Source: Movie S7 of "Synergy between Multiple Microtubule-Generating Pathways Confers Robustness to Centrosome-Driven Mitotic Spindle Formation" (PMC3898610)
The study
The authors ask how the mitotic spindle forms in living Drosophila syncytial embryos, where many spindles form together in a shared cytoplasm. They disturb different sources of microtubules with mutants, injected interfering antibodies or cold, and film what happens. One target is Augmin, a protein complex that makes new microtubules from existing ones.

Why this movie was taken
To compare mitosis with and without Augmin function using Rod-GFP. Rod is a checkpoint protein of the RZZ complex that binds kinetochores; its location serves as a readout of kinetochore-microtubule attachment. Left (A): control Rod-GFP embryo. Right (B): Rod-GFP embryo injected with interfering antibodies against the Augmin subunit Dgt6. Grey/white is Rod-GFP, the only marker; microtubules and DNA are not labelled. Spinning disk confocal, 60x objective, five slices per stack, about 22°C. Each panel is 39.67 µm × 39.67 µm. The clock appears to be min:s, 00:00 to 05:26. The control recording is shorter (stated to finish at 162 s), after which A is black.

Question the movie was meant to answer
Where is Rod-GFP over time during mitosis, and does its location or movement differ between the control and the anti-Dgt6-injected embryo?

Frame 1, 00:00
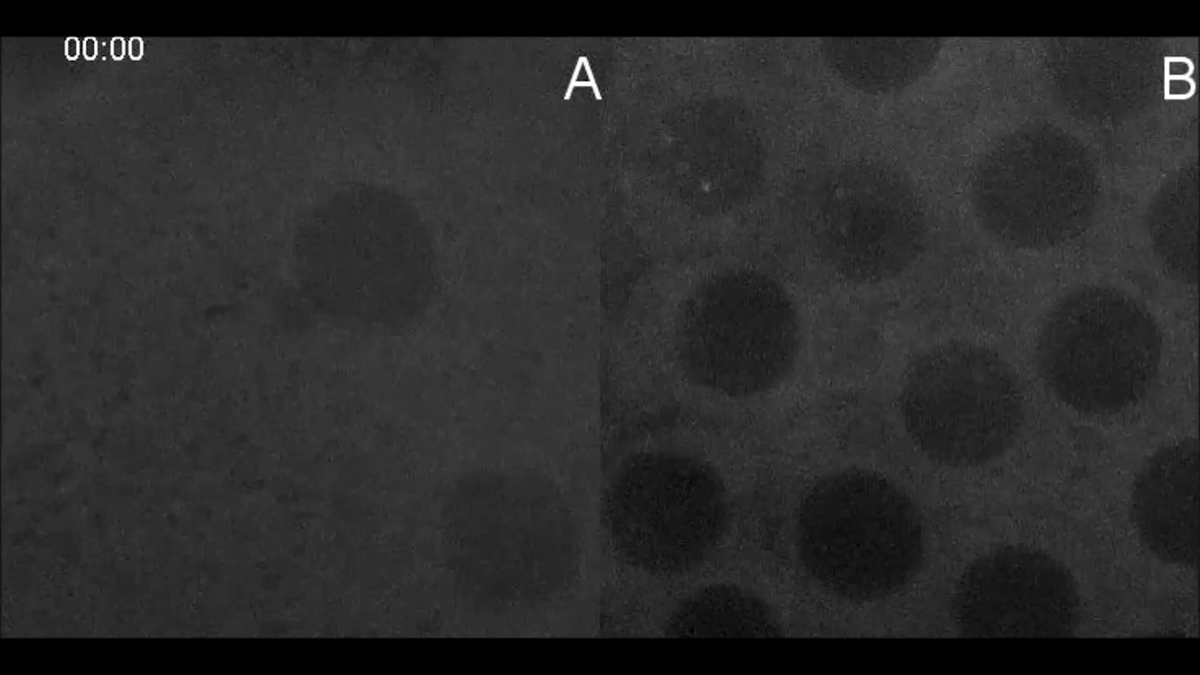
These embryos are syncytial: many nuclei share one cytoplasm and divide nearly together, often in waves, with no membranes between them. Rod, part of the RZZ complex, is known to stay largely cytoplasmic in interphase and to load onto kinetochores once the nuclear envelope becomes permeable in early mitosis. There RZZ recruits dynein and supports the checkpoint that delays anaphase. When microtubules attach, dynein carries Rod off kinetochores along kinetochore fibres toward the poles, so its route reports attachment. Augmin recruits γ-tubulin to existing microtubules to nucleate new ones, amplifying spindle and kinetochore fibres. Blocking Dgt6 therefore tests whether kinetochores still acquire microtubules that can carry Rod away, and how quickly.

Both embryos are now at the threshold of mitosis. Most nuclei still exclude Rod-GFP and stand out as round, dark areas in a labelled cytoplasm, so their envelopes are still barriers. In the anti-Dgt6 embryo, exclusion is weaker toward one side of the field, and two nuclei there contain a few puncta, probably the first kinetochores loading Rod as a mitotic wave arrives. The two control nuclei exclude Rod only faintly and show no clear puncta; they may be starting to admit it. They are also sparser, possibly an earlier cycle, so the embryos may not be exactly stage-matched. No attachment difference can be judged yet.

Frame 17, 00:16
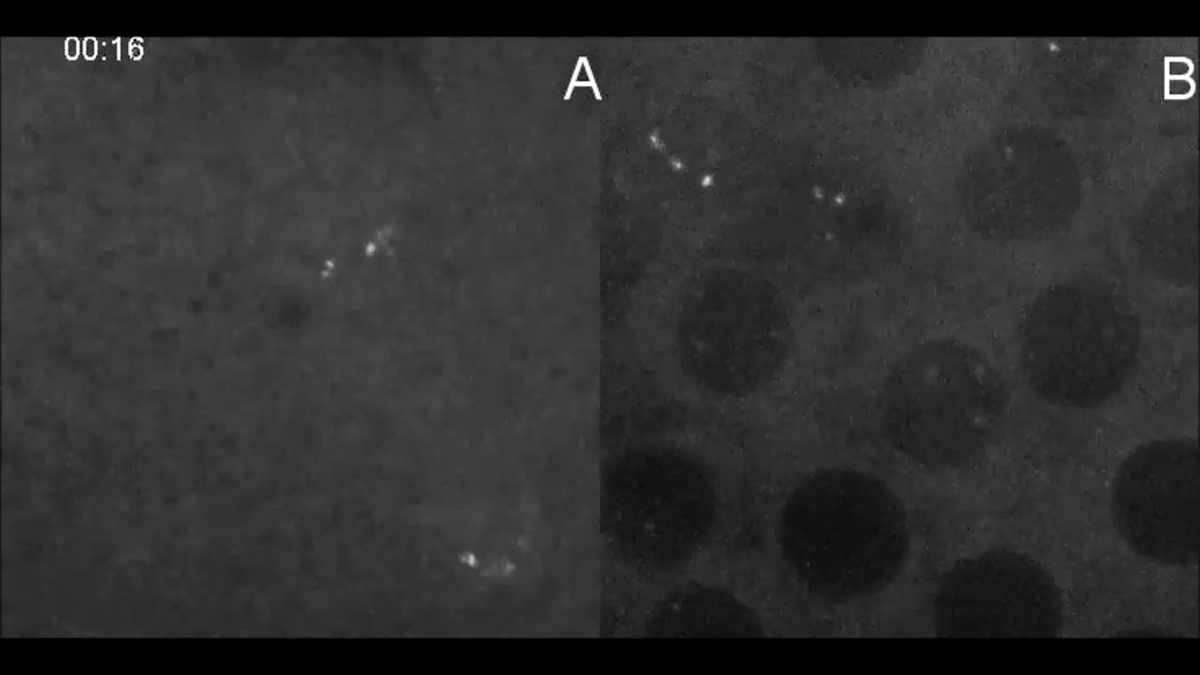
Rod is entering the nuclei and loading onto kinetochores in both embryos, so this first step does not visibly depend on normal Augmin function. In the control, Rod exclusion fades over about 10 s. A first faint punctum appears in one nucleus by about 00:08–00:10, while that nucleus is still slightly dark, and soon after in its neighbour; brighter clusters follow by 00:16. Their sudden brightening at the end may be exaggerated by video compression. There are fewer clusters than the 16 kinetochores expected from eight replicated chromosomes, so several probably overlap or lie outside the imaged slices.

In the anti-Dgt6 embryo, the two leading nuclei lose most of their exclusion while their puncta brighten. Neighbours begin to show faint puncta while still partly dark, and the farthest nuclei still exclude Rod strongly. This gradient supports a mitotic wave. In both embryos, envelopes seem to become leaky gradually, with kinetochores capturing the first Rod that enters. No Rod streams toward the poles yet, so attachment cannot be compared.

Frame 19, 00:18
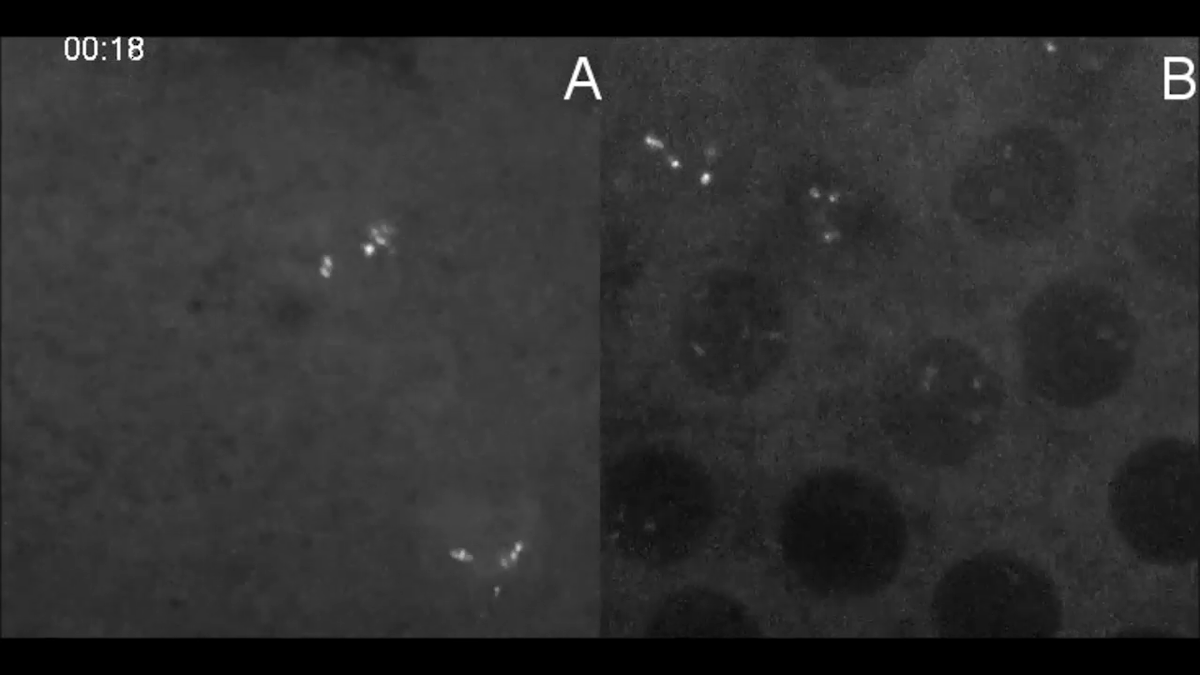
Kinetochores keep accumulating Rod in both embryos over these two seconds, and none yet sheds it toward a pole. In the control, the clusters resolve into more separate puncta, including two close, similarly bright dots. These could be sister kinetochores or adjacent chromosomes; Rod alone cannot tell. The puncta of both control nuclei shift slightly the same way, by about 0.2–0.7 µm, so whole nuclei are probably being carried along rather than single chromosomes pulled by microtubules. The wider spread in one nucleus comes mainly from puncta that have newly brightened, as more kinetochores load Rod.

In the anti-Dgt6 embryo, a third punctum brightens in one leading nucleus, and puncta sharpen in neighbours that still partly exclude Rod. Even one of the darkest nuclei contains faint puncta. Kinetochores therefore concentrate Rod before the nucleoplasm has equilibrated with the cytoplasm, as expected if they bind the little that leaks in. The wave continues, and loading still gives no sign of an attachment difference.

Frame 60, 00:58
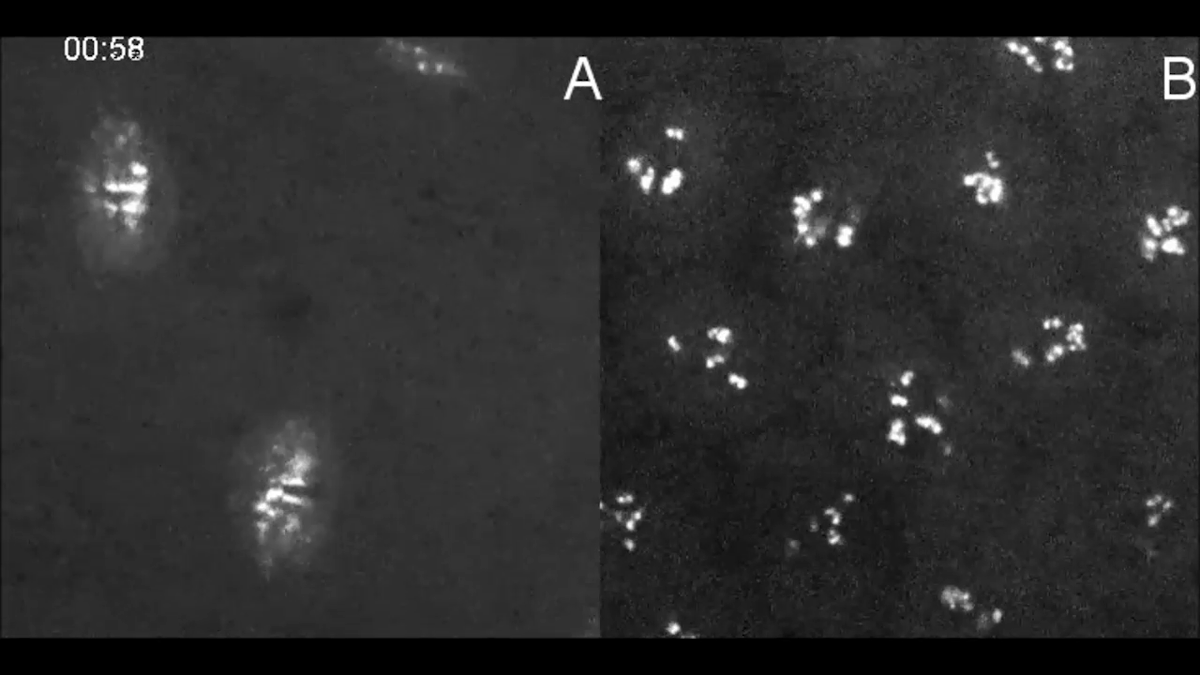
The control kinetochores now appear to be shedding Rod along attached microtubules, whereas those in the anti-Dgt6 embryo mostly keep it. In the control, Rod first rises through each whole nuclear region: by about 00:22–00:30 a smooth round disc is brighter than the cytoplasm, before any streak is seen, so some Rod there is probably soluble. Kinetochores brighten into close parallel pairs, probably sisters facing opposite poles. From about 00:38, faint streaks extend from them, and by 00:58 the disc has become a streaky spindle-shaped zone on both sides of the central kinetochores. The streaks, more than the diffuse signal, fit dynein carrying Rod along kinetochore fibres.

In the anti-Dgt6 embryo, the wave finishes crossing the field and every visible nucleus loads Rod. Even the leading nuclei, which showed puncta about 10 s before the control's, have compact, brightening puncta, no clear streams and little alignment. Their kinetochores probably lack enough stable microtubule contacts, but this could still be delay rather than failure, given the uncertain stage match.

The control nuclei travel together by about 13–17 µm in this interval, so bulk flow or embryo drift carries them.

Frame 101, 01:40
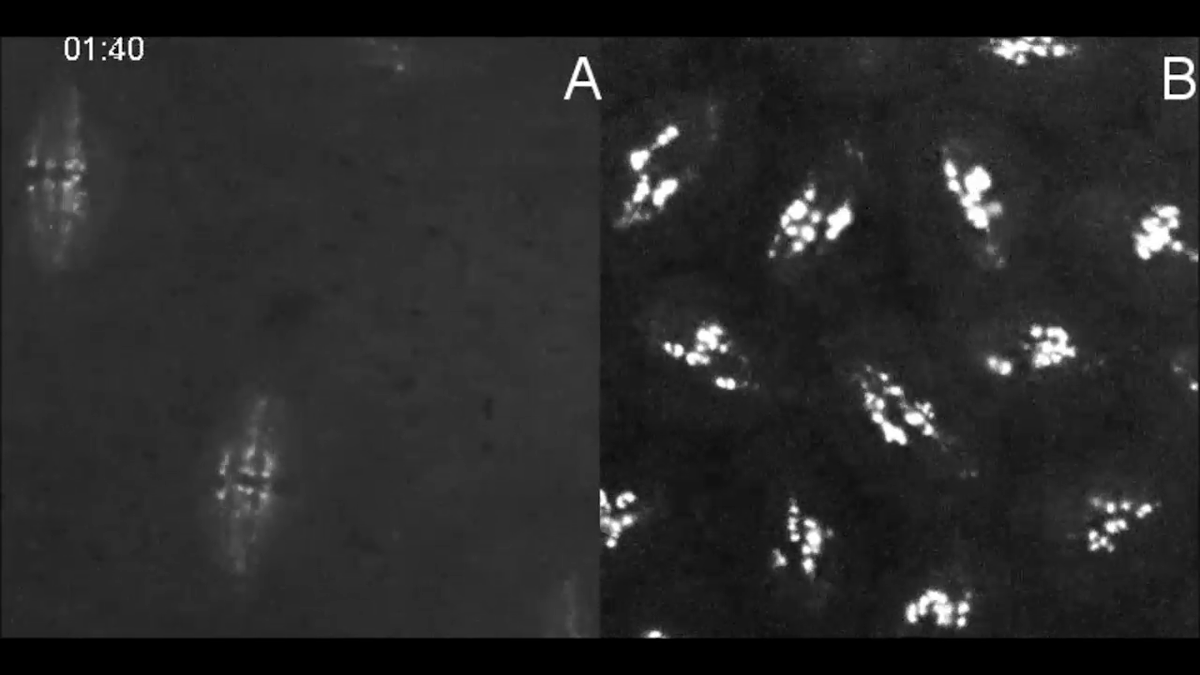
The control kinetochores now drain Rod along bioriented attachments, while the anti-Dgt6 kinetochores keep gaining it. By about 01:12–01:26 the control sisters form two parallel rows across the spindle equator, as in metaphase, and the diffuse poleward signal resolves into beaded lines running from individual kinetochores. These lines strengthen the case for transport along kinetochore fibres, probably by dynein. Kinetochore Rod then falls while the cytoplasm dims only about 10%, so removal is outpacing loading; bleaching alone is less likely.

In the anti-Dgt6 embryo, puncta grow brighter and remain scattered or clumped, without a metaphase plate. The cytoplasm around them dims by nearly a fifth, as expected if kinetochores are drawing down the shared Rod pool, although bleaching may contribute. From about 01:20, however, several groups elongate and faint, broken trails extend from their ends. Some kinetochores have therefore probably gained microtubules, carrying a little Rod away but too slowly to empty them. This tempers my earlier reading: attachment looks delayed and sparse rather than absent, as expected if other microtubule sources persist. Neither embryo has entered anaphase.

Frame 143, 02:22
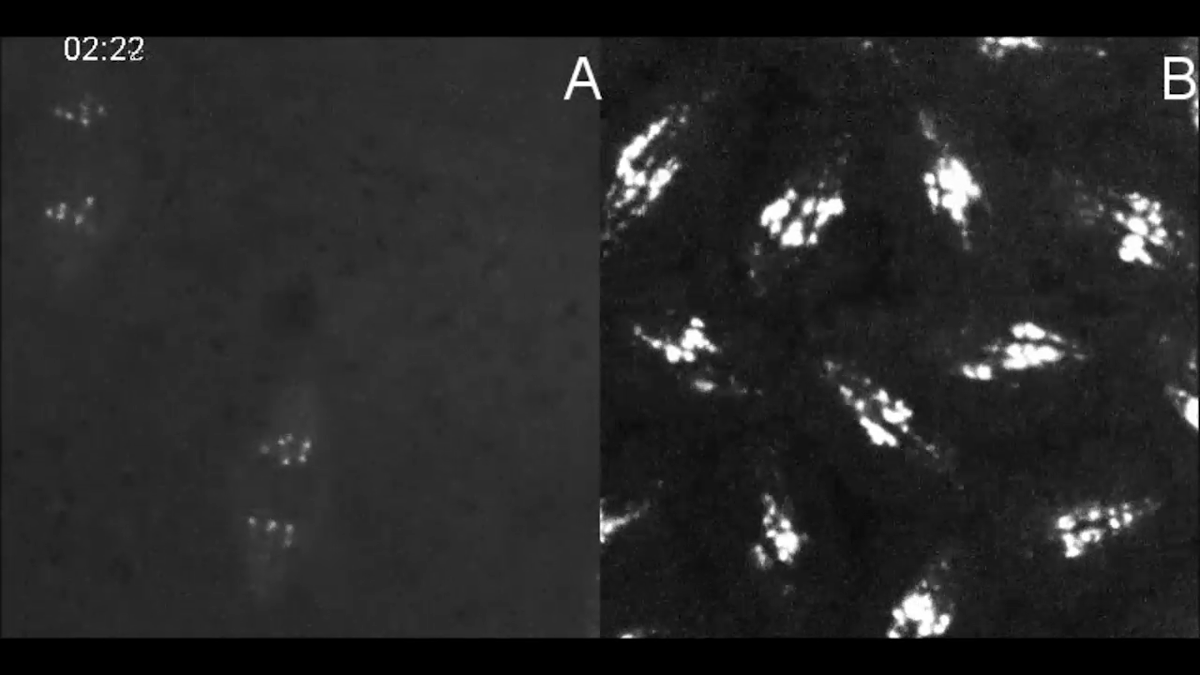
The control embryo has entered anaphase, while the anti-Dgt6 embryo remains in a prometaphase-like state. The control's sister kinetochores begin parting at about 01:54–02:00 in one spindle and several seconds later in its neighbour. The leading sets reach roughly 6–7 µm apart by 02:22, moving poleward at about 0.1 µm/s each. This implies the checkpoint has been satisfied and cohesin cleaved. The beaded lines fade as sisters separate, but each kinetochore keeps a small Rod pool. Rod therefore need not leave completely before anaphase; probably little remains available for streaming.

In the anti-Dgt6 embryo, Rod trails become clearer and more widespread, extending from opposite ends of several elongated clusters. More kinetochores are thus probably engaging microtubules built without Augmin, and Rod transport itself still works. Yet their kinetochores stay very bright, unaligned and unseparated, consistent with incomplete attachment sustaining the checkpoint. Saturated signal prevents judging whether they have started to empty.

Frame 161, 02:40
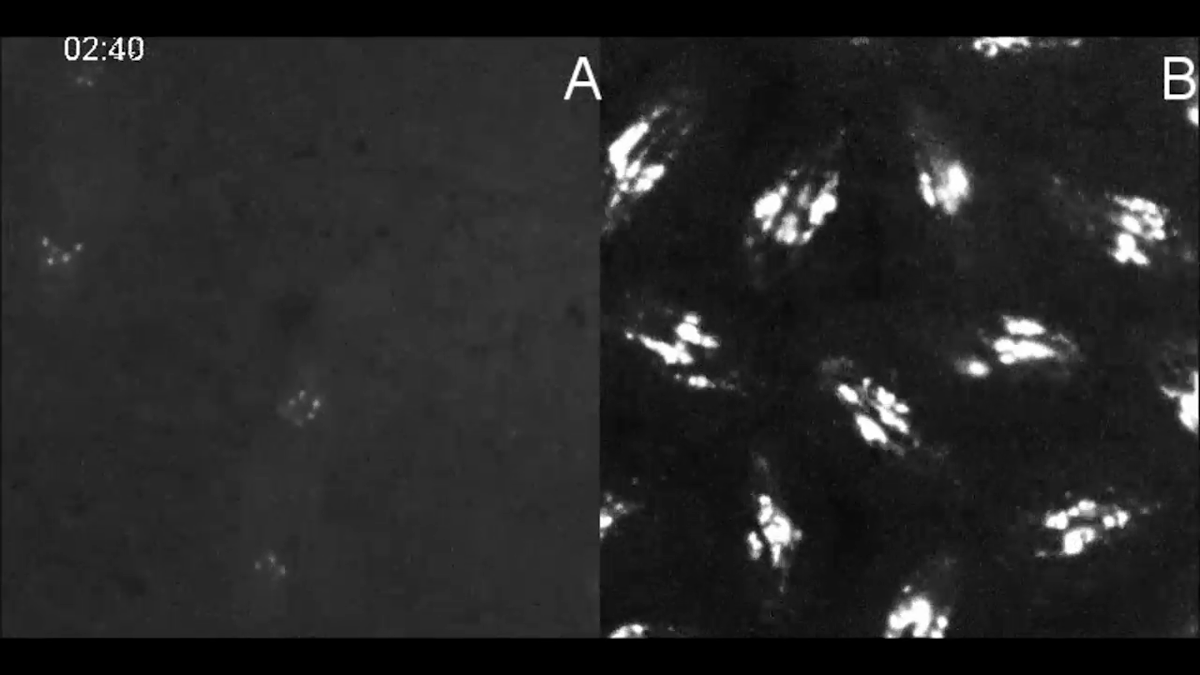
The control embryo is completing chromosome-to-pole movement, while the anti-Dgt6 embryo still holds its kinetochores in a prometaphase-like state. In both control spindles, the sister sets go from about 5–6.5 µm to about 11 µm apart, separating at about 0.3 µm/s, nearly twice as fast as in the preceding 20 s. Each set gathers into a tight arc or ring, as expected when kinetochore fibres shorten and converge near a pole. Spindle elongation joining in could explain the speeding-up, but unlabelled poles prevent splitting the two. The diffuse Rod around the spindle fades, while the kinetochores keep a small, dimming pool that no longer streams visibly. Some of that dimming could be sets leaving the imaged slices.

The anti-Dgt6 kinetochores only jostle. They remain bright and unseparated, and their trails flicker without growing clearly stronger, so Rod transport has not yet outpaced loading. Several clusters stretch along the presumed spindle axis, probably from pulling by a few microtubules. The delay relative to the control therefore lengthens, although the inexact stage match still limits its precise size.

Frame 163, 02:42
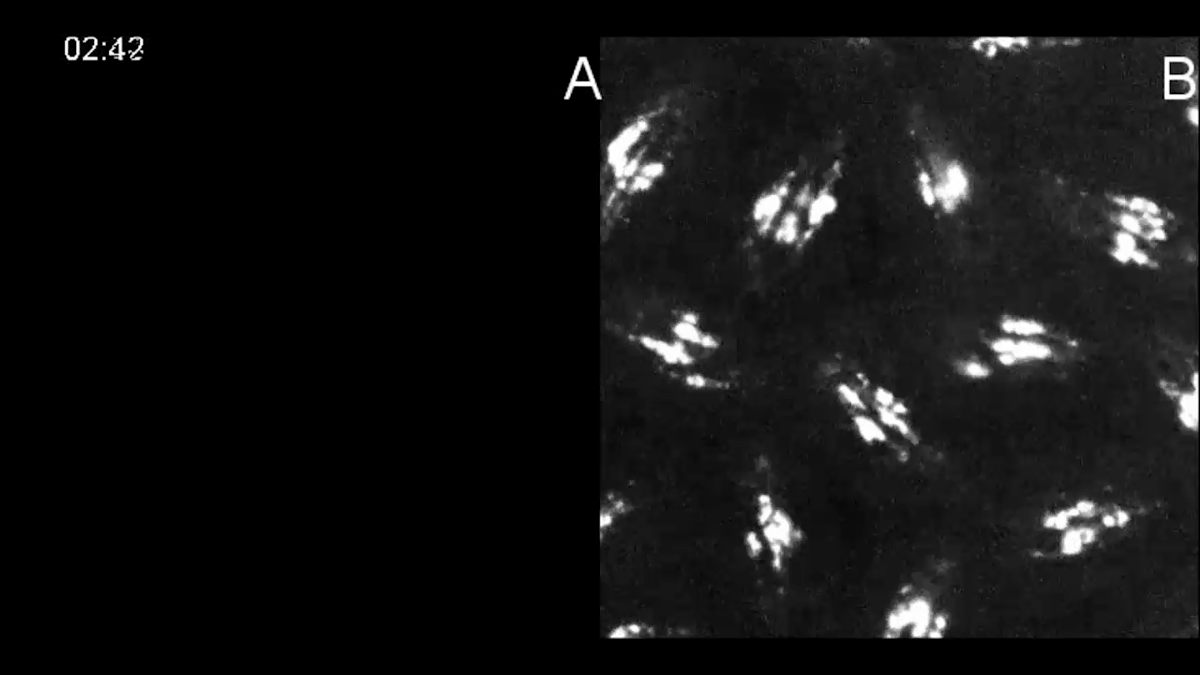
The anti-Dgt6 embryo stays in its prometaphase-like state. Over these two seconds its kinetochores only shift slightly within their clusters, staying bright, unaligned and unseparated, and the thin Rod trails at the cluster ends change no more than their usual flicker. The control recording ends here, so its blank panel is not loss of Rod; its kinetochores were last seen in late anaphase, and its telophase and return to interphase are not shown.

The control therefore becomes a fixed reference. Its kinetochores went from first visible Rod loading to sister separation in roughly 110 s. The leading anti-Dgt6 nuclei already held Rod puncta at the first frame, about 10 s before the control's, yet remain unseparated some 45 s after the control's anaphase began. That is consistent with the checkpoint still being active because attachments are too few or too weak. Whether these kinetochores eventually shed Rod and divide, or stay arrested, will separate delay from failure.

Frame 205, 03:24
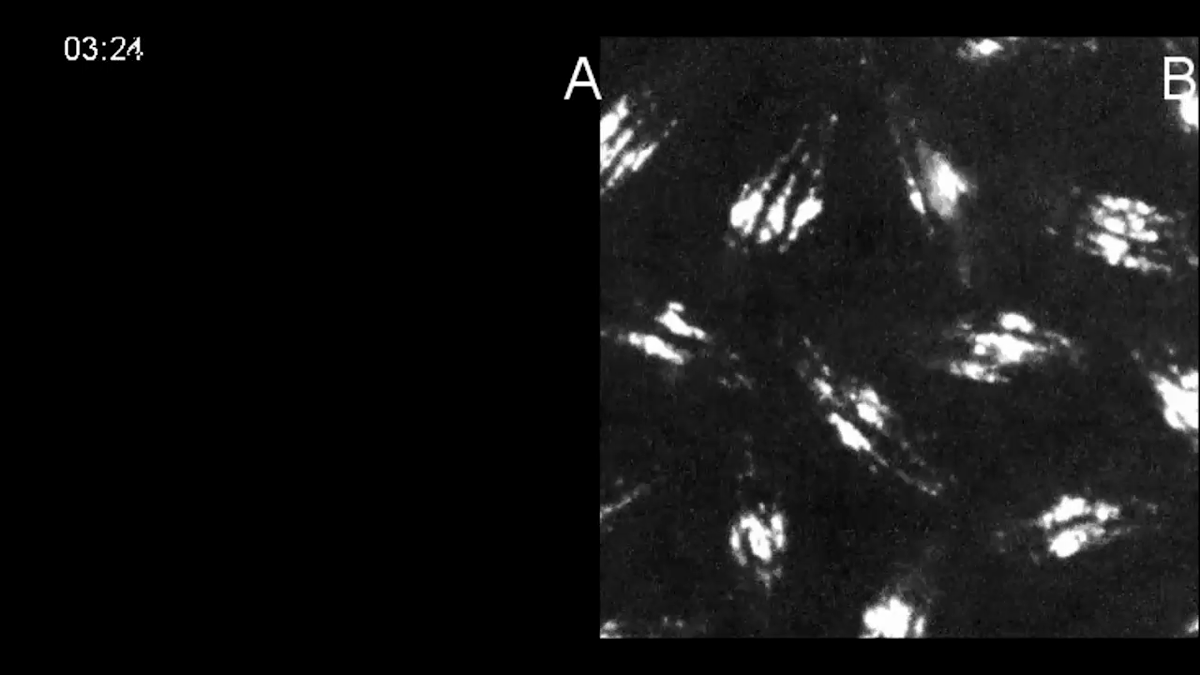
The anti-Dgt6 kinetochores are gaining longer, more continuous Rod tracks without entering anaphase. In one group, a short fringe becomes three or so beaded lines that converge about 7 µm away, presumably at a pole; in a central group, tracks from both ends now span roughly 13 µm. Rod is therefore probably travelling by dynein along thin kinetochore fibres built by centrosomal or other Augmin-independent nucleation. The beads change from moment to moment, as expected of intermittent cargo, and several clusters are drawn into strands along the spindle axis, some lying side by side. Tracks remain lopsided in places, so some kinetochores may be attached more strongly toward one pole.

Even so, kinetochores stay saturated and unseparated, without a tidy plate, about 90 s after the control began anaphase. The Rod held on kinetochores and tracks still rises by roughly 10–20% in several groups that stay in view, so loading probably still exceeds removal, sustaining the checkpoint. One isolated punctum fades, but it blurs as it does so, suggesting it left the imaged slices rather than shed its Rod.

